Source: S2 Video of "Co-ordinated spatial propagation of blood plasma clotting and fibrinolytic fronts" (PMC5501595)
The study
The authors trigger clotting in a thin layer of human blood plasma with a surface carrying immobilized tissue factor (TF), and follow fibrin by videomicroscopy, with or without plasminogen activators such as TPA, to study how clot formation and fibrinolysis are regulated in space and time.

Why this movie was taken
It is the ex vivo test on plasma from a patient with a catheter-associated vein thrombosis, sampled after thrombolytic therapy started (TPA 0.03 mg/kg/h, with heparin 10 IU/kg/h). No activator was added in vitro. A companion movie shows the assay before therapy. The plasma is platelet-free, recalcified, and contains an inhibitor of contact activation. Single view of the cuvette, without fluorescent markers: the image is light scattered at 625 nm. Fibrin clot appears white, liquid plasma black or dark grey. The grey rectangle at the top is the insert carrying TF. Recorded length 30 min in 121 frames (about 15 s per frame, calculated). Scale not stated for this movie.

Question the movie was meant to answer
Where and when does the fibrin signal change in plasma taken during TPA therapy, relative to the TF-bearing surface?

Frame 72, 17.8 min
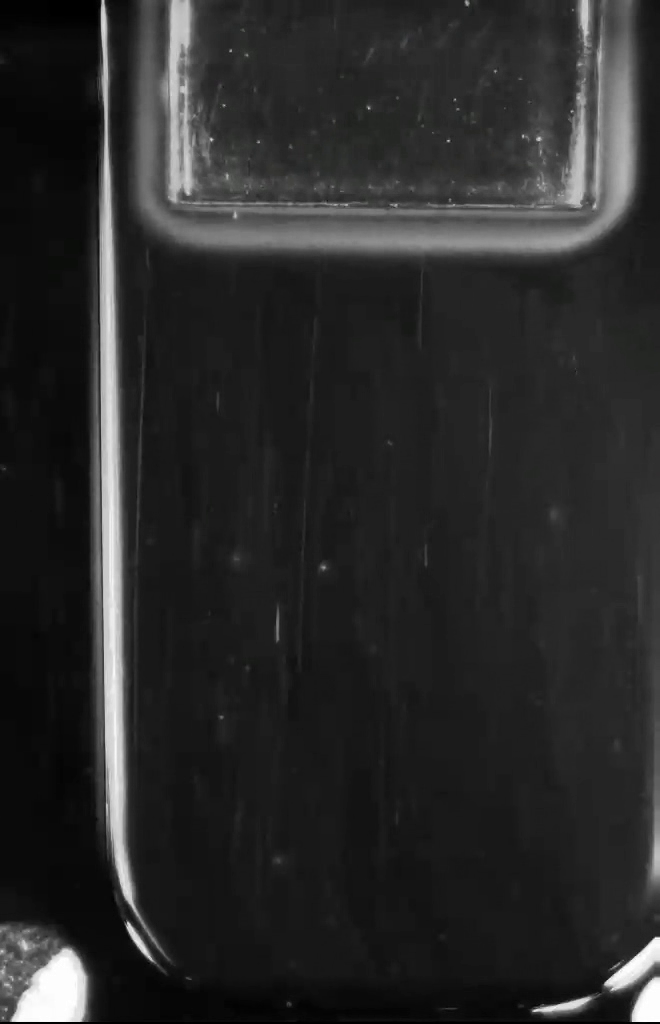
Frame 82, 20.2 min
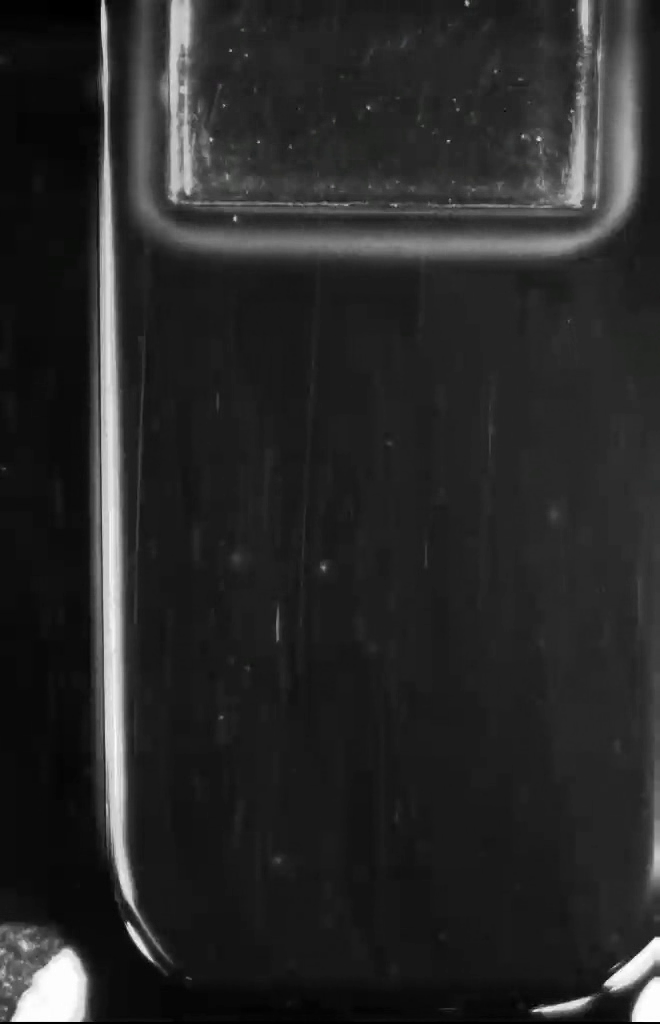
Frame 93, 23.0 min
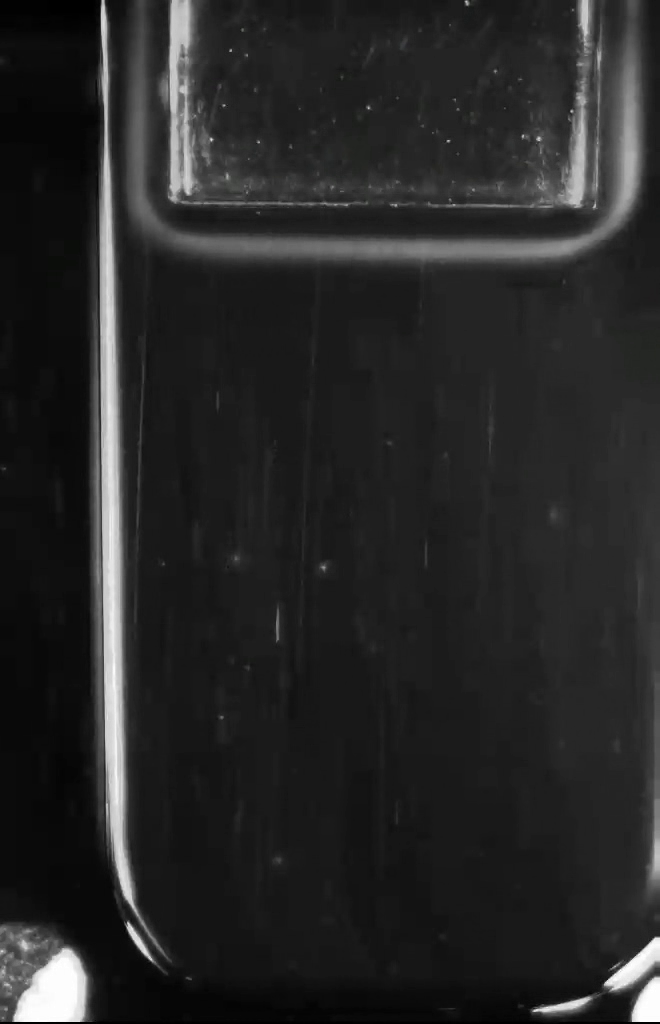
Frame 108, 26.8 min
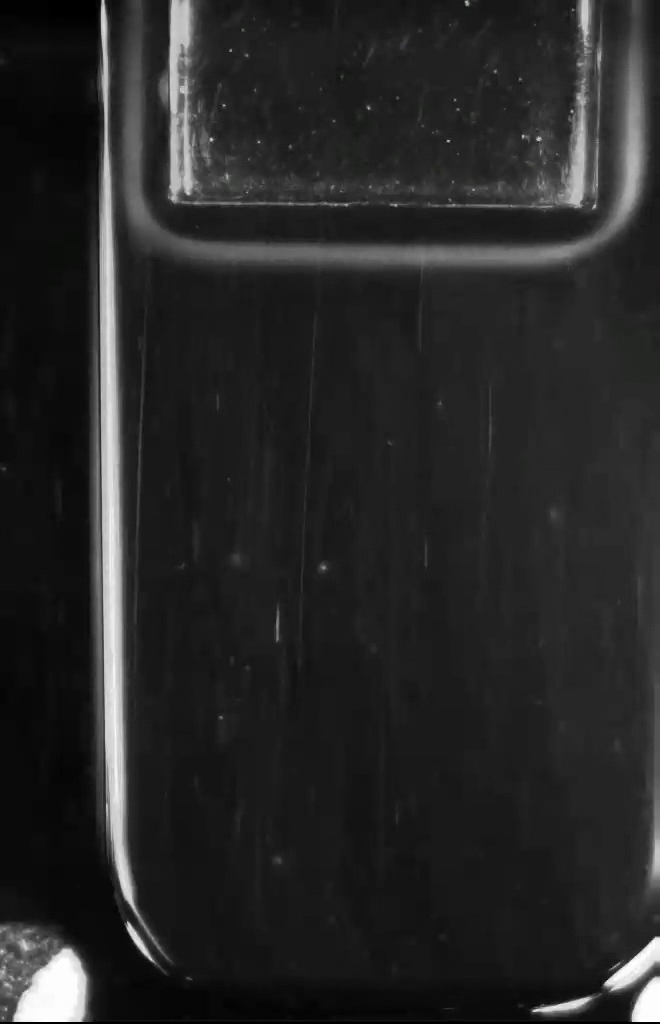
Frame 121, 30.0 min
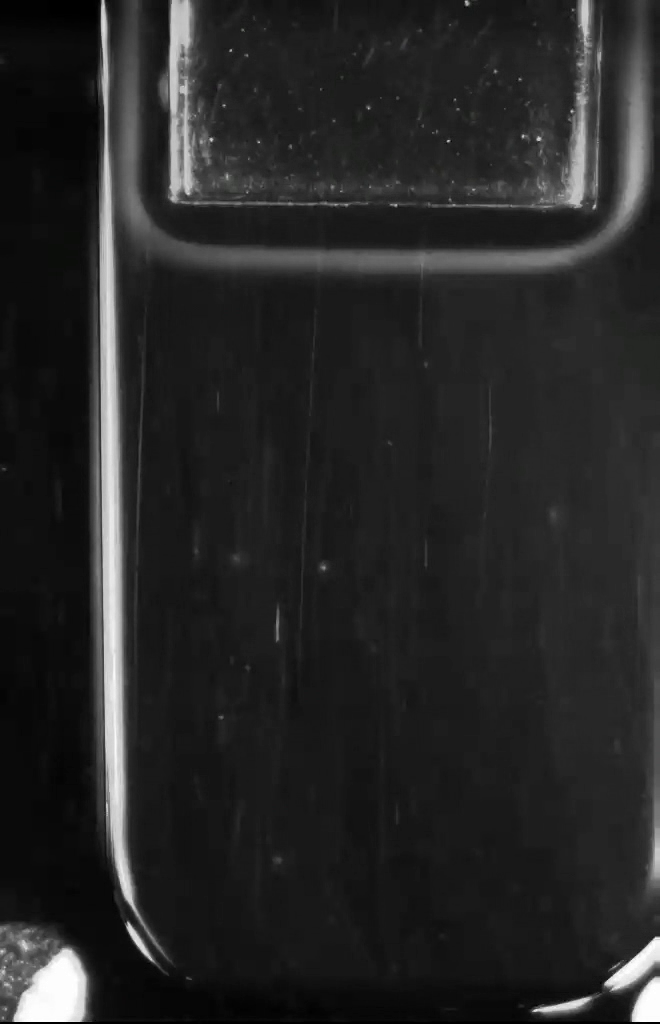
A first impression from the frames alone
Fibrin lives for a nearly fixed time, so lysis follows clotting outward as a delayed front and leaves a moving shell. Seen: fading begins just outside the TF edge at about 15.5 min and moves outward in the order the fibrin formed. By 23-30 min a continuous band with two roughly parallel boundaries moves away from the insert. The notes estimate a fibrin survival of about 14-17 min at each distance, with little change from near TF to the shell. Inference: each layer runs its own lysis clock (TPA and plasminogen loading, then accelerating plasmin) that starts at polymerization. The apparent slowing of lysis would then only replay the earlier slowing of clot growth. A lysis wave driven by plasmin or TPA released from dissolved fibrin should instead shorten the lifetime of outer layers. TPA in this plasma was present from the start and no source was placed at TF, so lysis starting from the TF side needs an explanation such as this.

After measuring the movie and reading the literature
Fibrin dissolves a set time after forming
In one patient's plasma containing the clot-dissolving drug TPA, clot layers outside a thin zone at the trigger surface faded to half about 14 minutes after they formed, so dissolution followed clotting outward like a delayed copy; the cause was not tested.

The test that would decide the cause, TPA added after clotting, cannot be run on these movies, and blur was not removed. What follows is a measured timing pattern with an inferred cause.

In this patient plasma, clot grows from the tissue-factor surface, and after about 15 min its inner part fades, leaving a shell that moves outward. The first reader proposed that fibrin lives for a fixed time. Outside the surface zone, fibrin formed between 3 and 14 min faded to half after 14.2 min (SD 0.46), although growth slowed from 4.8 to 1.8 px/min. A lysis front trailing by a constant distance fits four to five times worse, and the shell narrows as growth slows, as a constant delay predicts.

Three results limit the claim. Fibrin at the surface lasts about 19 min: lysis starts 8-14 px off the edge and also runs inward. The delay dips slightly mid-clot. And only the midpoint is nearly fixed: high-threshold survival shortens with distance and low-threshold survival lengthens somewhat.

Among four other TPA movies, three show a near-constant midpoint delay (S3 13.1 min, S4 6.3, S5 6.3) and one does so loosely (S6 6.3). The single no-TPA control does not fade. Each condition is one recording. The in vitro movies all used 14 nM TPA (a check and the S1 Appendix caption). Isolated clot foci offer a weak check on whether a signal from the surface is needed. Of three measured, two (both S4) fade at the centre about 4-6 min after their main rise, but only partly; one S6 focus clears slowly, and an S3 focus had not clearly hollowed.

The source paper already holds the main idea. It reports that lysis follows clotting, that clot formation limits lysis speed (Fig 7), and that plasmin generation starts on fibrin as soon as it appears. It also reports off-surface lysis with two opposite fronts at low TPA, and suggests dense fibrin, factor XIII or TAFI. Its plots show that the delay is not general: it shrinks with distance at 30 and 100 nM TPA and grows at 800 nM or with streptokinase (read by eye).

My conclusion is that a local fibrin-age clock is the likely cause in these five recordings (about 70%). Plasmin or TPA released during lysis is a live rival, and a plasmin wave keeping pace with clotting would look alike. What remains is a quantitative sharpening of the authors' conclusion, plus a detail they describe differently: here lysis begins just off the surface, not on it.

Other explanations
1. Plasmin or TPA released by dissolved fibrin drives or speeds lysis. For: lysis catches up at higher doses in Fig 1B5 and 4B; 85%-level time shortens with distance; midpoint dips mid-clot. Against: no overall shortening of midpoint delay in the main movie, S3 or S5 beyond 0.13 min per 10 px; two S4 foci fade without contact, weakly. A coupled plasmin wave that simply keeps pace with clotting would look the same here. About 20% as main driver.
2. Constant-distance lag or an independent steady wave. Against: whole-band fits 2-8 times worse in 5 of 5 and the shell narrows. For: one S4 strip fits constant distance better (0.74 against 0.88), where a focus merges with the clot. About 4%.
3. Optical artefact (blur, keyframes, illumination). Against: S1 control does not fade. Blur may explain much of the threshold dependence; untested. About 3% for the fading itself.
4. Detachment or drift of the clot. Against: insert edge and scratches stay put. About 3%.
Long-lived surface layer: denser fibrin, factor XIII or TAFI at high thrombin is the paper's proposal, untested; reflection at the insert edge may add.

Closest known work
PMC5501595 (source, opened) is nearest: same two fronts, same cause in words, speeds correlated between conditions. Left as new: survival time measured at each distance, constant at the midpoint within a recording.
PMC12283144 (opened in passages): confocal platelet plasma with TPA; lysis starts in dense fibrin and extends outward, plasminogen accumulation is delayed with radius, and lysis time is half-rise to half-fall in turbidity. Same: inner fibrin lyses first. Differs: around platelets, measures plasminogen; I saw no age rule in the passages.
PMC5547096 (abstract only): lysis front when TPA enters at the clot edge; external lysis.
PMC13702216 (abstract only): internal clot lysis time against fibrinogen and thrombin, without the spatial front.

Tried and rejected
Constant-distance lag: rejected in the whole-band average of 5 of 5 TPA movies, but not in one S4 strip. Threshold tests: midpoint stable, other levels not. Strips: agree in main and S3; S4 strip 3 and S5 strip 0 are noisy (SD about 0.9); the S6 whole-band trend (+0.31 min per 10 px) reverses within strips (-0.11 to -0.25), so it comes from a tilted front (inference). Single lifetime script failure fixed. In S4 and S6 plasma is brighter before clotting than after lysis, so S4 was rechecked with separate baselines. Not run: deblurring, kinetic simulation, the third S4 focus. Not possible with these movies: late TPA, dose series. Literature search covers openly licensed papers only.

